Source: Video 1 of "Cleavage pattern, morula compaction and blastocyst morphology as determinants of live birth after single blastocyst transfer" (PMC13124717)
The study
A retrospective analysis of human embryos from IVF or ICSI at one Swedish clinic, cultured without interruption in EmbryoScope time-lapse incubators (37°C, 6% CO2, 5% O2). A senior embryologist re-reviewed the recordings, scoring the first two mitotic divisions, morula compaction and blastocyst quality, and these were compared with clinical outcomes.

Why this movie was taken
It is one of five example movies cited to illustrate categories of division or compaction used in the scoring. It shows one embryo in a culture well (label "Well 1"), in greyscale, with no fluorescent marker described. The printed clock runs from 0.2 h to 139.9 h; its zero point is not stated. The paper gives imaging every 15 min; the file has about 419 distinct images among 838 frames, which averages nearer 20 min. No scale bar.

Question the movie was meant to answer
How does this embryo divide early in culture, and how does it develop over the rest of the recording?

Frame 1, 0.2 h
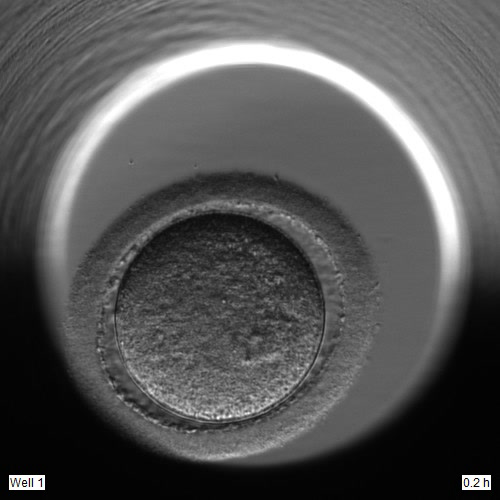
A single human egg cell, presumably just inseminated or injected, sits at rest before its first division. The large round cell fills most of its zona pellucida, the thick glycoprotein coat, and a narrow perivitelline space, with fine grains along the zona's inner face, separates the two. Unlabelled contrast comes from refractive differences, so the granular cytoplasm reflects densely packed organelles and stored material.

No pronuclei can be made out, and no polar body is clear in this focal plane. The cell is therefore probably in the hours before pronuclei form, which would fit a clock started near insemination, but this frame alone cannot confirm fertilization.

In a normal human zygote, maternal and paternal pronuclei appear, move together and break down, and a spindle, typically organized with sperm-derived centrioles, divides the cell in two about a day after insemination. Stored maternal RNA and protein run these early cleavages until the embryonic genome takes over, mainly around the four- to eight-cell stage. The cells then compact into a morula and form a blastocyst by about day five. The recording tests whether the first two divisions are orderly, giving two and then four cells, and whether any error there is carried into compaction and blastocyst formation.

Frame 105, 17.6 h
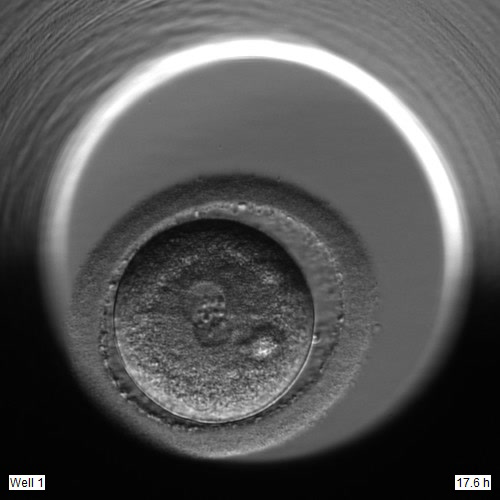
The egg has been fertilized and is now a zygote, with two pronuclei pressed together near its centre. They are absent at 2.9 h, visible and already touching by 11.6 h, and larger by 14.9 h, as expected when nuclear envelopes import protein around decondensing chromatin. This timing supports a clock started near insemination. In human zygotes, sperm-aster microtubules and dynein bring the pronuclei together, and both genomes replicate before envelope breakdown.

By 17.6 h several nucleolar precursor bodies cluster where the pronuclei meet. Other work links such clustering to chromatin gathering at the interface, which helps the two genomes join the first spindle. Both envelopes still appear intact, so the zygote has not entered mitosis.

The cell also shrank slightly, mostly by 6–9 h, widening the perivitelline space; fluid loss or cortical contraction could explain this. Coarse refractile patches emerged from about 6 h, and one persists beside the pronuclei, probably clustered organelles or an inclusion. A polar body is still not clear.

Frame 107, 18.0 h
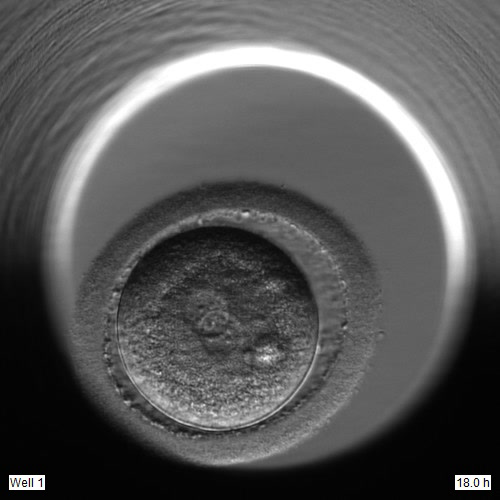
The zygote is still in its pronuclear stage and shows no clear biological step over these 0.4 h. The two pronuclei stay pressed together near the centre, but their outlines are fainter. The separate nucleolar precursor bodies at their interface now look like one small ringed cluster. The bodies may have shifted or begun to merge within the nucleoplasm, or the pronuclei may have turned slightly. However, the well and embryo moved together between these images, so a small change of focal plane could explain the difference. Fading outlines alone are therefore not evidence of envelope breakdown.

The zygote keeps its diameter and smooth, round outline, so the earlier shrinkage has not resumed and no furrow has begun. The refractile patch also remains beside the pronuclei, suggesting that the cytoplasm was not broadly rearranged. The zygote is probably completing DNA replication or in G2 before its first mitosis, though unlabelled images cannot show which.

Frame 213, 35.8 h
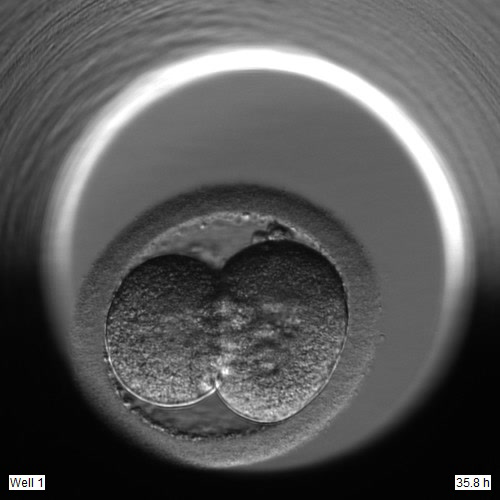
The zygote has completed its first mitosis and is now a two-cell embryo. The pronuclei stayed together and grew clearer until about 27.8 h, with nucleolar precursor bodies lined up at their interface. Those bodies were distinct again by about 19 h, so their apparent merging at 18.0 h was probably a focus or rotation effect.

Both pronuclei faded at 28.1 h and were gone by 28.5 h while the cell was still round, which marks envelope breakdown and entry into mitosis. At 30.8 h the cell flattened along one side, and by 31.1 h a complete furrow, presumably actomyosin positioned by the spindle, had cut it in two. Envelope breakdown to cleavage therefore took nearly 3 h, and the cut itself less than about 20 min. One blastomere is larger, suggesting a somewhat unequal split; its surface stays ruffled for up to an hour, while the smaller cell looks smooth.

Neither cell then divided; they settled into a broad contact. Small bodies that appeared at the cleft near 32 h came to lie over the larger cell; they could be fragments or polar-body remnants. The single refractile patch is gone, and mottled patches now lie mainly in the larger cell and along the contact, probably redistributed organelles. No nuclei can be identified with confidence.

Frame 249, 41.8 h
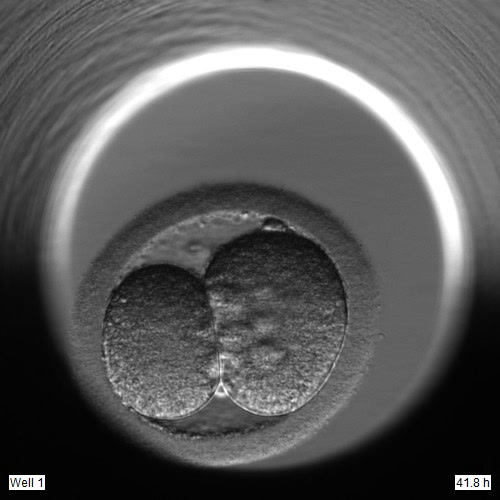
The embryo is still in its second cell cycle: neither blastomere divides over these 6 h, so the two-cell stage has now lasted nearly 11 h. In human embryos it typically lasts about 10–12 h, mostly for DNA replication and G2, so this is not a delay.

The cells gradually settle against each other. Their membranes become a distinct, fairly straight boundary, probably through adhesion and relaxation of cortical tension after cytokinesis. They also slide or turn within the zona: the smaller cell sinks into free perivitelline space while the larger presses the small bodies against the coat. The larger cell still looks bigger, supporting an unequal first division, although rotation may exaggerate this.

In the smaller cell, a central patch with small dark spots is faintly visible from about 36.5 h and clearest at 38–40 h. Its spots blur at 40.5 h and the patch is gone by 40.8 h, while the larger cell's mottling stays equally sharp. That favours a nucleus with nucleolar precursors whose envelope broke down before mitosis, over a focus change. In the larger cell a weaker spotted area beside the mottled patches is lost near 40 h, perhaps its own envelope breakdown, but its nucleus was never distinct.

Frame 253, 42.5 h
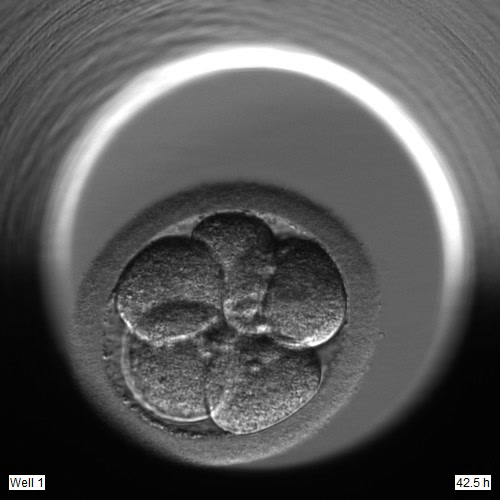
The two blastomeres divide within about 0.7 h, but abnormally: the larger one splits directly into three and the embryo goes from two cells to about five. At 42.1 h furrows converge inside the larger cell and mark out three lobes of substantial size, while the smaller cell is still whole. By 42.5 h the three lobes look like separate cells, the middle one narrow and wedged against its neighbours, and the smaller cell has divided in two.

Two successive mitoses would need far more than 20 minutes, so the larger cell probably built a tripolar spindle, perhaps from extra or split centrosomes, with a furrow forming between each pair of poles. In other human embryos such divisions usually distribute chromosomes unevenly, though neither spindle nor chromosomes are visible here. One product could lack a nucleus, or an incomplete furrow could still regress.

The smaller cell's division supports the earlier reading that its envelope broke down near 40.8 h.

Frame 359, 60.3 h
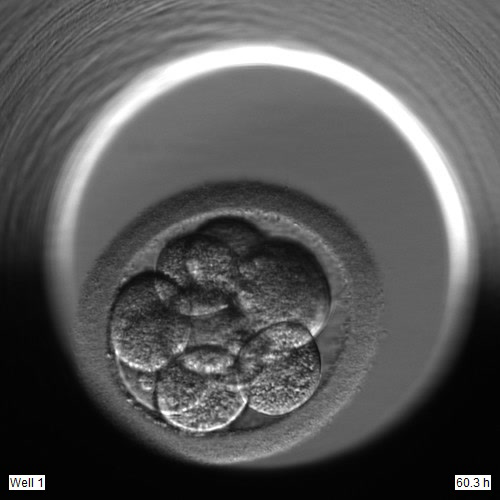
The embryo has completed another cleavage round and now has roughly nine or ten blastomeres, although overlap makes the count uncertain. The five cells from the abnormal division rounded up and stayed separate for about 13 h, so the three-way cleavage held: no furrow regressed, and the narrow middle product filled out into a broad cell. Division then came as a burst. One three-way product furrowed at 55.9 h and was two round, granular cells by 56.2 h; the middle product and the smaller blastomere's daughters followed by about 57.2 h. The daughters are smaller, which fits cleavage without growth.

The largest blastomere, the third product of the three-way split, lagged. It stayed smooth and round to about 59 h, then changed shape abruptly at 59.6–59.9 h; a second outline appeared behind it and its front profile narrowed by about a fifth, as expected if its volume halved. It probably divided out of the focal plane, two to three hours after the others.

This near-normal pace suggests that any chromosome errors did not stop the cycle. In other work, checkpoints are weak at these stages, while the embryonic genome is only becoming active. The cells are rounded with distinct outlines, so compaction has not begun. A small body that lay between two cells against the zona, a polar body or fragment, is no longer distinct.

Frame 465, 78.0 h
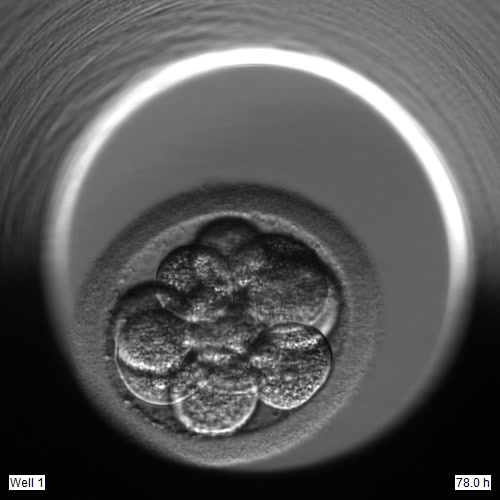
The embryo lingers at about nine or ten cells: no cleavage is clear over nearly 18 h, and the blastomeres mainly shift and overlap. In human embryos this cycle is often long, as it gains gap phases and major embryonic genome activation takes hold. The pause may therefore be normal, or some cells may be slowed by chromosome errors from the three-way division.

The curved edge behind the large blastomere persists throughout. That fits a second cell lying under it, the product of its late division out of plane, better than a passing fold. The two granular daughters of another three-way product keep their places against the zona and can be followed without a break.

By 78.0 h the cytoplasm of several cells looks more coarsely granular and some inner boundaries are fainter. Organelle clustering and early adhesion could explain this, but so could overlap or focus. The outer surface stays scalloped, with rounded cells, so the embryo has not compacted: E-cadherin adhesion and cortical tension have not yet drawn it into a smooth mass.

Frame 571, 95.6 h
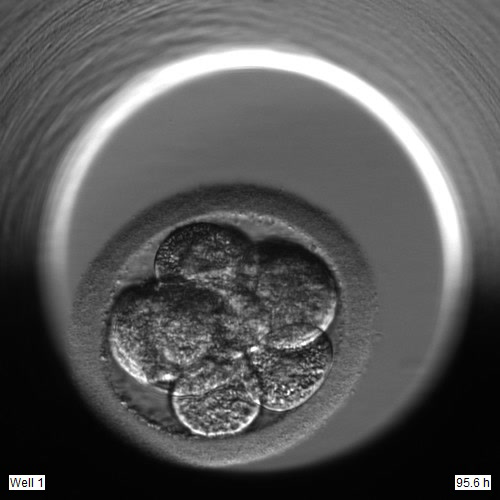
The embryo resumes dividing and then compacts, but only in part. Between about 81 and 83 h the cells opposite the large blastomere rearrange into smaller, distinct profiles, so at least some divide. They stay rounded until about 86.8 h, so the faint boundaries at 78.0 h were not the start of steady compaction.

At 87–88 h the dark clefts between those cells disappear, and by about 90.5 h they and a central neighbour form one smooth, round mass. Cells probably flattened together through E-cadherin adhesion and cortical actomyosin tension, hiding their boundaries. Cell fusion could look similar, but near 94 h and again at 95.6 h the mass turns lobed, with curved inner contours, which favours joined cells.

The rest stay out. The mass keeps an edge against the large blastomere and the granular cells above it, and two coarsely granular blastomeres remain round. Followed back, these two are daughters of one three-way product, and the large blastomere comes from another; the cells above probably come from the third. The mass lies where the evenly dividing blastomere's descendants were, so compaction seems to have sorted cells largely by that ancestry, though overlap could hide exceptions. The round pair briefly deforms, near 82 h and 89 h, without separating: perhaps failed cytokinesis. In other embryos, excluded cells often lack many chromosomes (PMC5575028).

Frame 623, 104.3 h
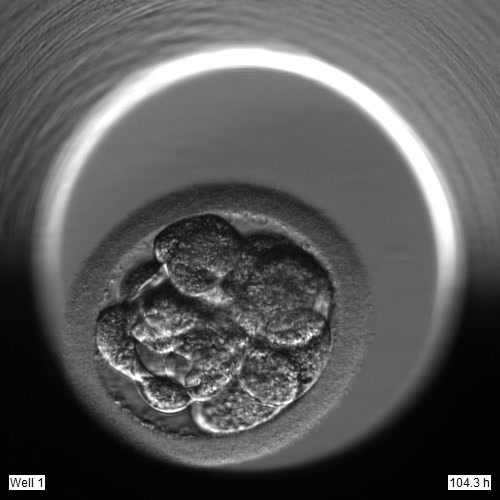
The partly compacted group tries to form a cavity, then loses its smooth shape. Its cells draw into one round mass by 97–98 h. Clear pockets appear among inner boundaries at about 100 h and by 102.6 h make a fluid-filled crescent between a thin outer rim and a granular inner group. This is probably early cavitation: in other embryos, outer cells sealed by tight junctions pump sodium, and water follows. Vacuoles or swelling from cell damage could look similar.

By 104.3 h the crescent is gone and the mass has broken into small lobed cells and clear compartments. The seal probably leaked and the cavity collapsed, perhaps as cells contracted or divided. The several cells exposed support adhesion over fusion.

The excluded blastomeres keep their outlines and a clear boundary with the mass throughout, so none joins before the cavity forms. One of the round granular pair flattens against the zona from about 100 h, and new profiles beside it by 104 h suggest some divisions. No shared cavity has formed.

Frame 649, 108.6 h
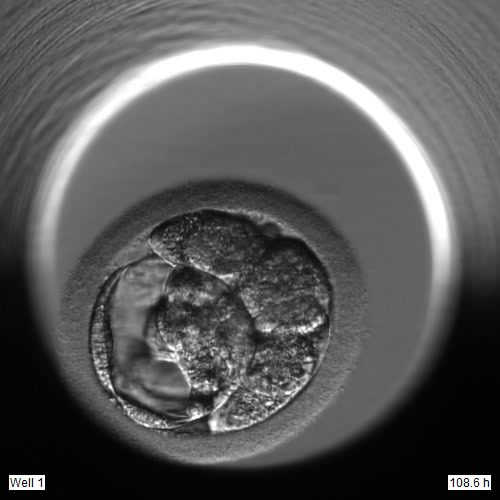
The compacted group forms its cavity again and this time keeps it, so part of the embryo is becoming a small blastocyst. By 104.6–105.0 h, within 0.7 h of the collapse, fluid again separates a thin outer rim from a granular cell cluster. The space then widens more slowly to 108.6 h as the rim stretches along the zona. Such rapid recovery supports a collapse followed by resealing, and makes vacuoles or cell damage less likely. The rim is probably early trophectoderm, with tight junctions holding fluid drawn in by sodium pumping. The cluster may include future inner cell mass, but also trophectoderm seen face-on.

The large granular blastomeres remain outside this cyst, behind a clear boundary. They lose their rounded bulges and flatten against the zona and each other, probably squeezed by the expanding cyst; their fading mutual boundaries could reflect compression or late adhesion. None clearly divides or joins the cyst. Their descent, at least in large part, from the three-way division fits removal of chromosomally abnormal cells, but their chromosomes cannot be seen.

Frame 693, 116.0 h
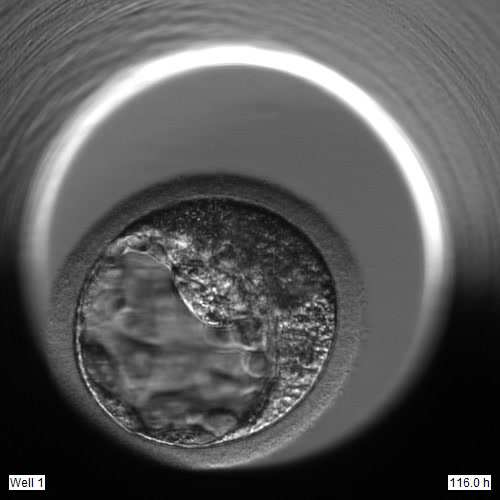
The cyst keeps filling at first, partly collapses once more, then expands rapidly into a blastocyst with a large fluid-filled cavity. Its cavity widens until about 110.5 h and then levels off, as the inner cluster is pushed back and flattened. Between 112.9 and 113.3 h it becomes clearly smaller, with a crumpled inner border and a thicker rim. Contraction or a brief junctional leak could explain this. By 114.6 h the cavity has more than recovered, and by 116.0 h it occupies roughly half the embryo. The trophectoderm has probably resealed and kept pumping, so osmotic inflow stretches its cells into a thin layer against the zona. The embryo now fills the coat, which widens and thins slightly under pressure.

The inner cluster flattens into a granular bulge facing the cavity, a plausible inner cell mass, though its identity is unproven. The large outside blastomeres are pressed into a dark crescent against the zona and their mutual boundaries disappear. A line still separates part of this material from the cyst, so compression without incorporation remains likelier, although late adhesion is possible.

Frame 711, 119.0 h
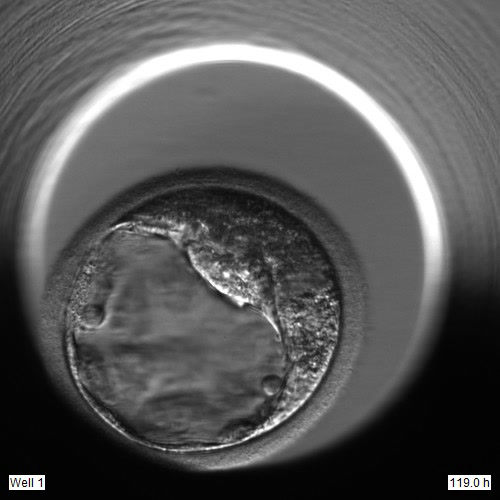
The blastocyst expands to about 117.3 h, slips back very slightly, then holds, so its trophectoderm now seals well but growth is not steady. The embryo's width rises by roughly 5% in the first hour or so, then drops by 2–3% near 118 h before levelling; the cavity follows the same course, with no real collapse. Sodium-driven water inflow probably continues, with small losses by leakage or contraction, and keeps the zona stretched thinner than at 116.0 h.

The inner cluster bulges into the cavity at about 117–118 h, around the slight contraction, then flattens by 118.7 h into a tighter, spindle-shaped mass with a smoother cavity-facing edge, tapering along the wall. Changing wall tension plus cell adhesion could explain this, and it fits a small inner cell mass, still without proof of identity.

Small round bodies line the cavity. One persists near the excluded cells; others appear briefly at different sites. They may be blebs, rounded mitotic trophectoderm cells or loose debris.

The excluded blastomeres stay pressed into their dark crescent. The line between them and the cyst is now longer and clearer, supporting exclusion over late incorporation.

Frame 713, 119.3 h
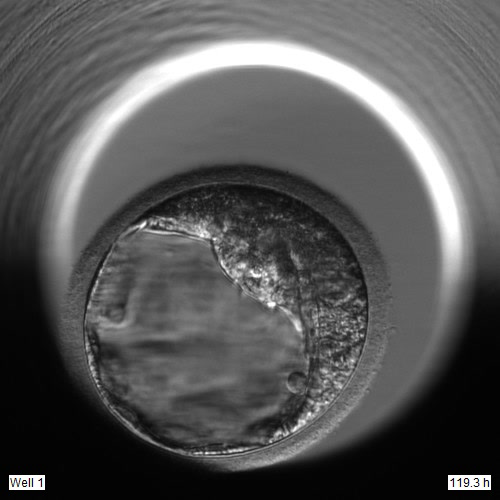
The blastocyst holds its cavity over these 0.3 h, with no new collapse and no clear step in development. The trophectoderm's seal is therefore intact, and ion-driven water inflow probably continues to balance or slightly exceed any leakage. The embryo's outline looks a few percent wider and the zona thinner, but the zona's outer diameter is essentially unchanged. The well also moved and the focus changed, so a plane nearer the embryo's widest section could explain much of this apparent growth.

The inner cluster stays flattened and tapered along the wall, still a plausible small inner cell mass. The two round bodies, on opposite sides of the cavity, keep their places relative to the embryo, which suggests they are attached to the wall rather than drifting. The excluded cells remain a granular crescent, and their boundary with the cyst now shows as closely spaced parallel lines, which fits two adjacent cell surfaces and continued exclusion.

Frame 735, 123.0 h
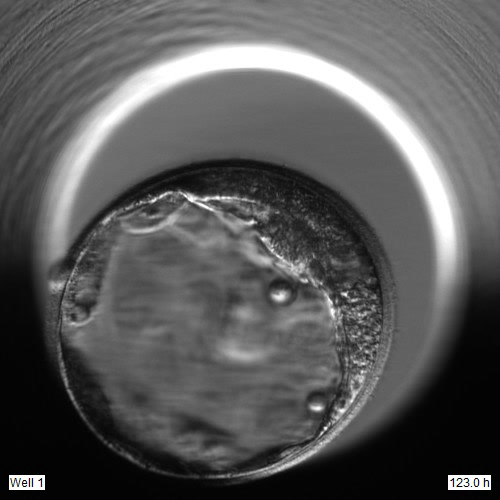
The blastocyst contracts slightly, then expands faster than before. Near 120.6 h its inner cluster bulges into a smaller cavity and the wall beside it buckles. This was probably brief trophectoderm contraction or leakage, far milder than the earlier collapses. From 121.3 h the cavity regrows, and by 123.0 h the embryo is over 10% wider than at 119.3 h. The zona's outer diameter also increases and its wall thins markedly, so this is real growth rather than a focus effect. Sodium-driven water inflow probably outpaces leakage and stretches the coat.

The inner cluster flattens along the wall, leaving little distinct inner cell mass in this plane. Small blebs appear on its surface at 120.6 h, and a larger round body lies there from 122.0 h, perhaps a bleb or extruded cell. The excluded cells are squeezed into a thinner crescent.

A small blurred bump now lies outside the zona, opposite the excluded cells. It could be trophectoderm starting to herniate through the coat, or debris; one appearance cannot establish hatching.

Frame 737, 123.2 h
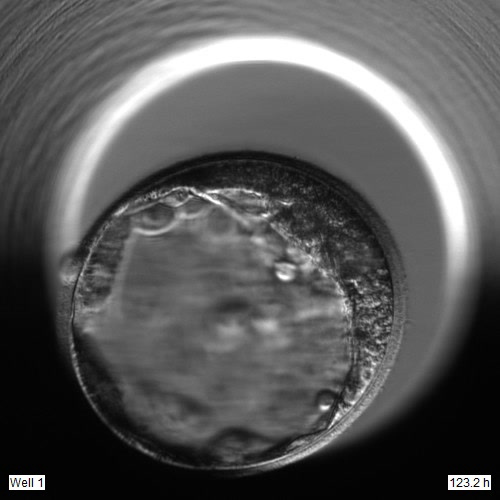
The blastocyst holds its expansion over these 0.2 h without growing measurably: the embryo and zona keep their width and the thinned coat stays taut. The trophectoderm's seal is therefore holding, with ion-driven water inflow roughly balancing leakage and the resistance of the stretched zona.

The cavity lining looks more scalloped. Several rounded profiles project from the wall beside the excluded cells, and a dome appears on the wall opposite. These may be trophectoderm cells bulging as their cortex contracts, blebs, or cells rounding for mitosis, but a focus shift could also reveal them. The round body near the flattened cluster has shifted slightly and now looks two-lobed, so it may be loosely attached rather than fixed; the other has moved less.

The excluded cells remain a compressed crescent. The bump outside the zona keeps its place and size relative to the embryo, making passing debris less likely. However, no gap in the zona or stalk joins it to the trophectoderm, so hatching is still unproven.

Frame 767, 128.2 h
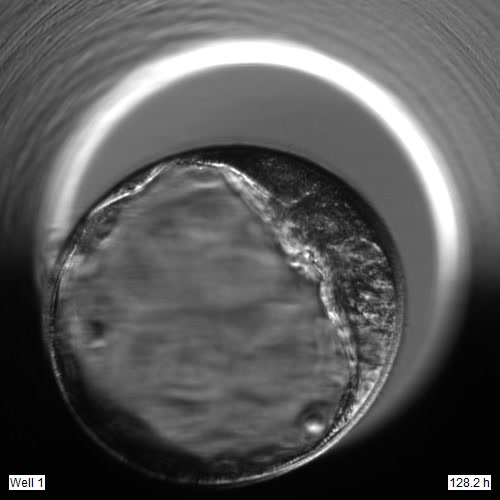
The blastocyst expands a little to 123.9 h, contracts sharply by 124.5–124.9 h, then refills and ends 7–10% wider than at 123.2 h. A brief junctional leak or trophectoderm contraction probably released fluid. The zona thickens as the embryo shrinks and thins again as it regrows, as an elastic coat would. Most recovery takes about two hours, suggesting that the trophectoderm resealed and kept pumping.

The contraction also brings the bump outside the zona into focus as a clear, rounded vesicle. At 124.2–124.9 h, while the coat is thick, a narrow band crosses its full width at the vesicle's base, and nowhere else in view. This is probably a small channel, so the vesicle is likelier a trophectoderm bleb or other embryo material pushed through it than debris, although blur from the vesicle could imitate a band. The vesicle then changes shape and is faint by 128.2 h. How a channel arose, by an injection needle, deliberate opening or local thinning, cannot be told.

The granular wall patch opposite the excluded cells, beside this site, thins out by 124.9 h; its cells probably flattened or left focus. The small body near the flattened cluster vanishes, while the one at the other end of the excluded cells persists. No distinct inner cell mass is clear. The excluded cells spread as the cyst contracts, and some mutual boundaries reappear by 128.2 h, favouring compression over late adhesion.

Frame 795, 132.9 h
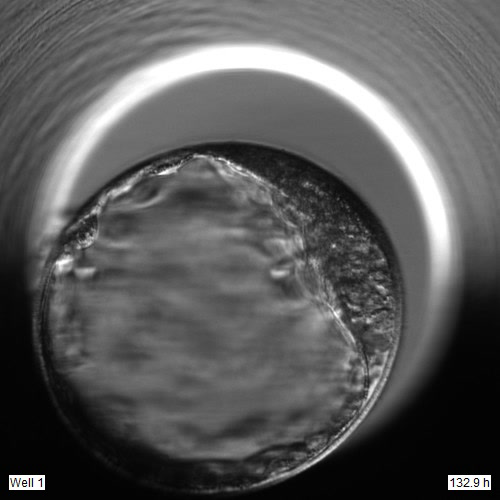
The blastocyst keeps expanding, but slowly: it ends only about 3% wider, with no collapse seen, and the zona stays thin and taut. The trophectoderm's seal therefore holds, with water inflow only slightly outpacing leakage and zona resistance.

The wall facing the excluded cells changes from a thick, ragged layer to a smoother one, edged in places by fine parallel lines, probably as its cells stretch. Behind it, most of the excluded cells' mutual boundaries fade again, which fits renewed compression. The round body near the end of their crescent is joined by others at 129.9 h, then is lost from that site; new bulges appear elsewhere on the wall. Such turnover suggests blebs or rounding cells. No distinct inner cell mass is clear.

The vesicle outside the zona recurs on the same stretch of coat as an elongated sac, a round vesicle and a blurred bump. By 132.9 h, granular cells thicken the wall beneath it. This fits trophectoderm or fluid repeatedly bulging through the small channel suspected earlier. The stretched zona is now too thin here to show a gap, and no cell body is seen outside, so hatching remains unproven.

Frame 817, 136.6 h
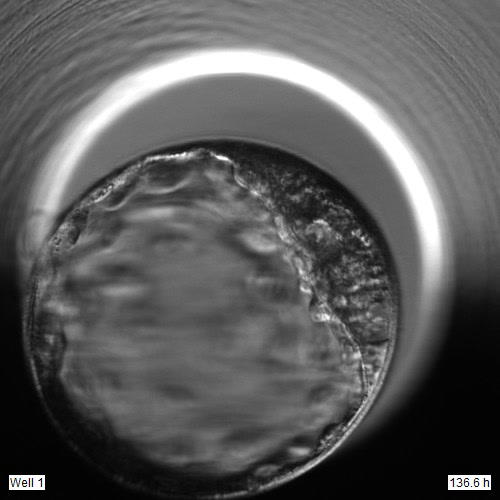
The blastocyst contracts again, then refills. Its width changes little to 133.6 h, drops by roughly 8% by 134.6 h, then recovers over about two hours, ending about 2% wider than at 132.9 h. The zona visibly thickens and then thins, so this is real volume change. As before, the trophectoderm probably leaked or contracted, resealed and resumed pumping; the small net gain suggests that repeated fluid loss and zona resistance now limit growth.

During contraction the wall buckles into bulges and folds, which partly flatten on refilling. Granular, spindle-shaped thickenings joined by thin stretches remain, probably individual trophectoderm cells, and another thickening appears along the wall from 135.9 h. No distinct inner cell mass is clear.

The excluded cells keep their crescent and boundary. A round profile beside that boundary at 135.9 h is lost by 136.6 h, perhaps a bleb or rounded cell.

A faint vesicle remains outside the zona above the granular wall cells. Its recurrence there fits the small channel suspected at the earlier contraction, but this time no gap can be made out as the zona thickens, and the embryo has not hatched.

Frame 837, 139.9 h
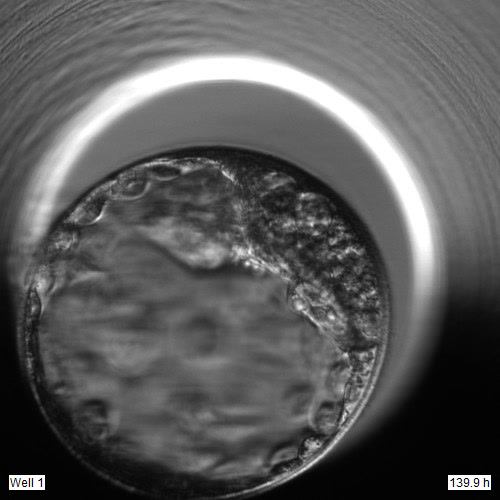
The blastocyst collapses abruptly, then refills within about two hours. Still expanded at 137.6 h, by 137.9 h its crumpled trophectoderm has pulled away from parts of the zona, which thickens; contraction, a junctional leak or both probably released fluid. The cavity already regrows by 138.2 h, and by 139.9 h the embryo is within a few percent of its starting width, so the trophectoderm resealed and kept pumping.

The collapse releases the excluded blastomeres from compression: they round up as separate cells, with clear space between some of them and the cyst, then are squeezed again. This strongly supports exclusion over late incorporation.

A granular mound beside them persists and flattens as the cavity refills. It is a plausible inner cell mass; its earlier absence was probably focus or orientation.

The recording ends with the embryo unhatched; a small zona channel is probable but not proven. The abnormal early cleavage therefore did not prevent an expanded blastocyst. Compaction left out cells that trace largely to the three-way division, but whether they, or the cells of the blastocyst, carry the wrong chromosomes remains unknown.

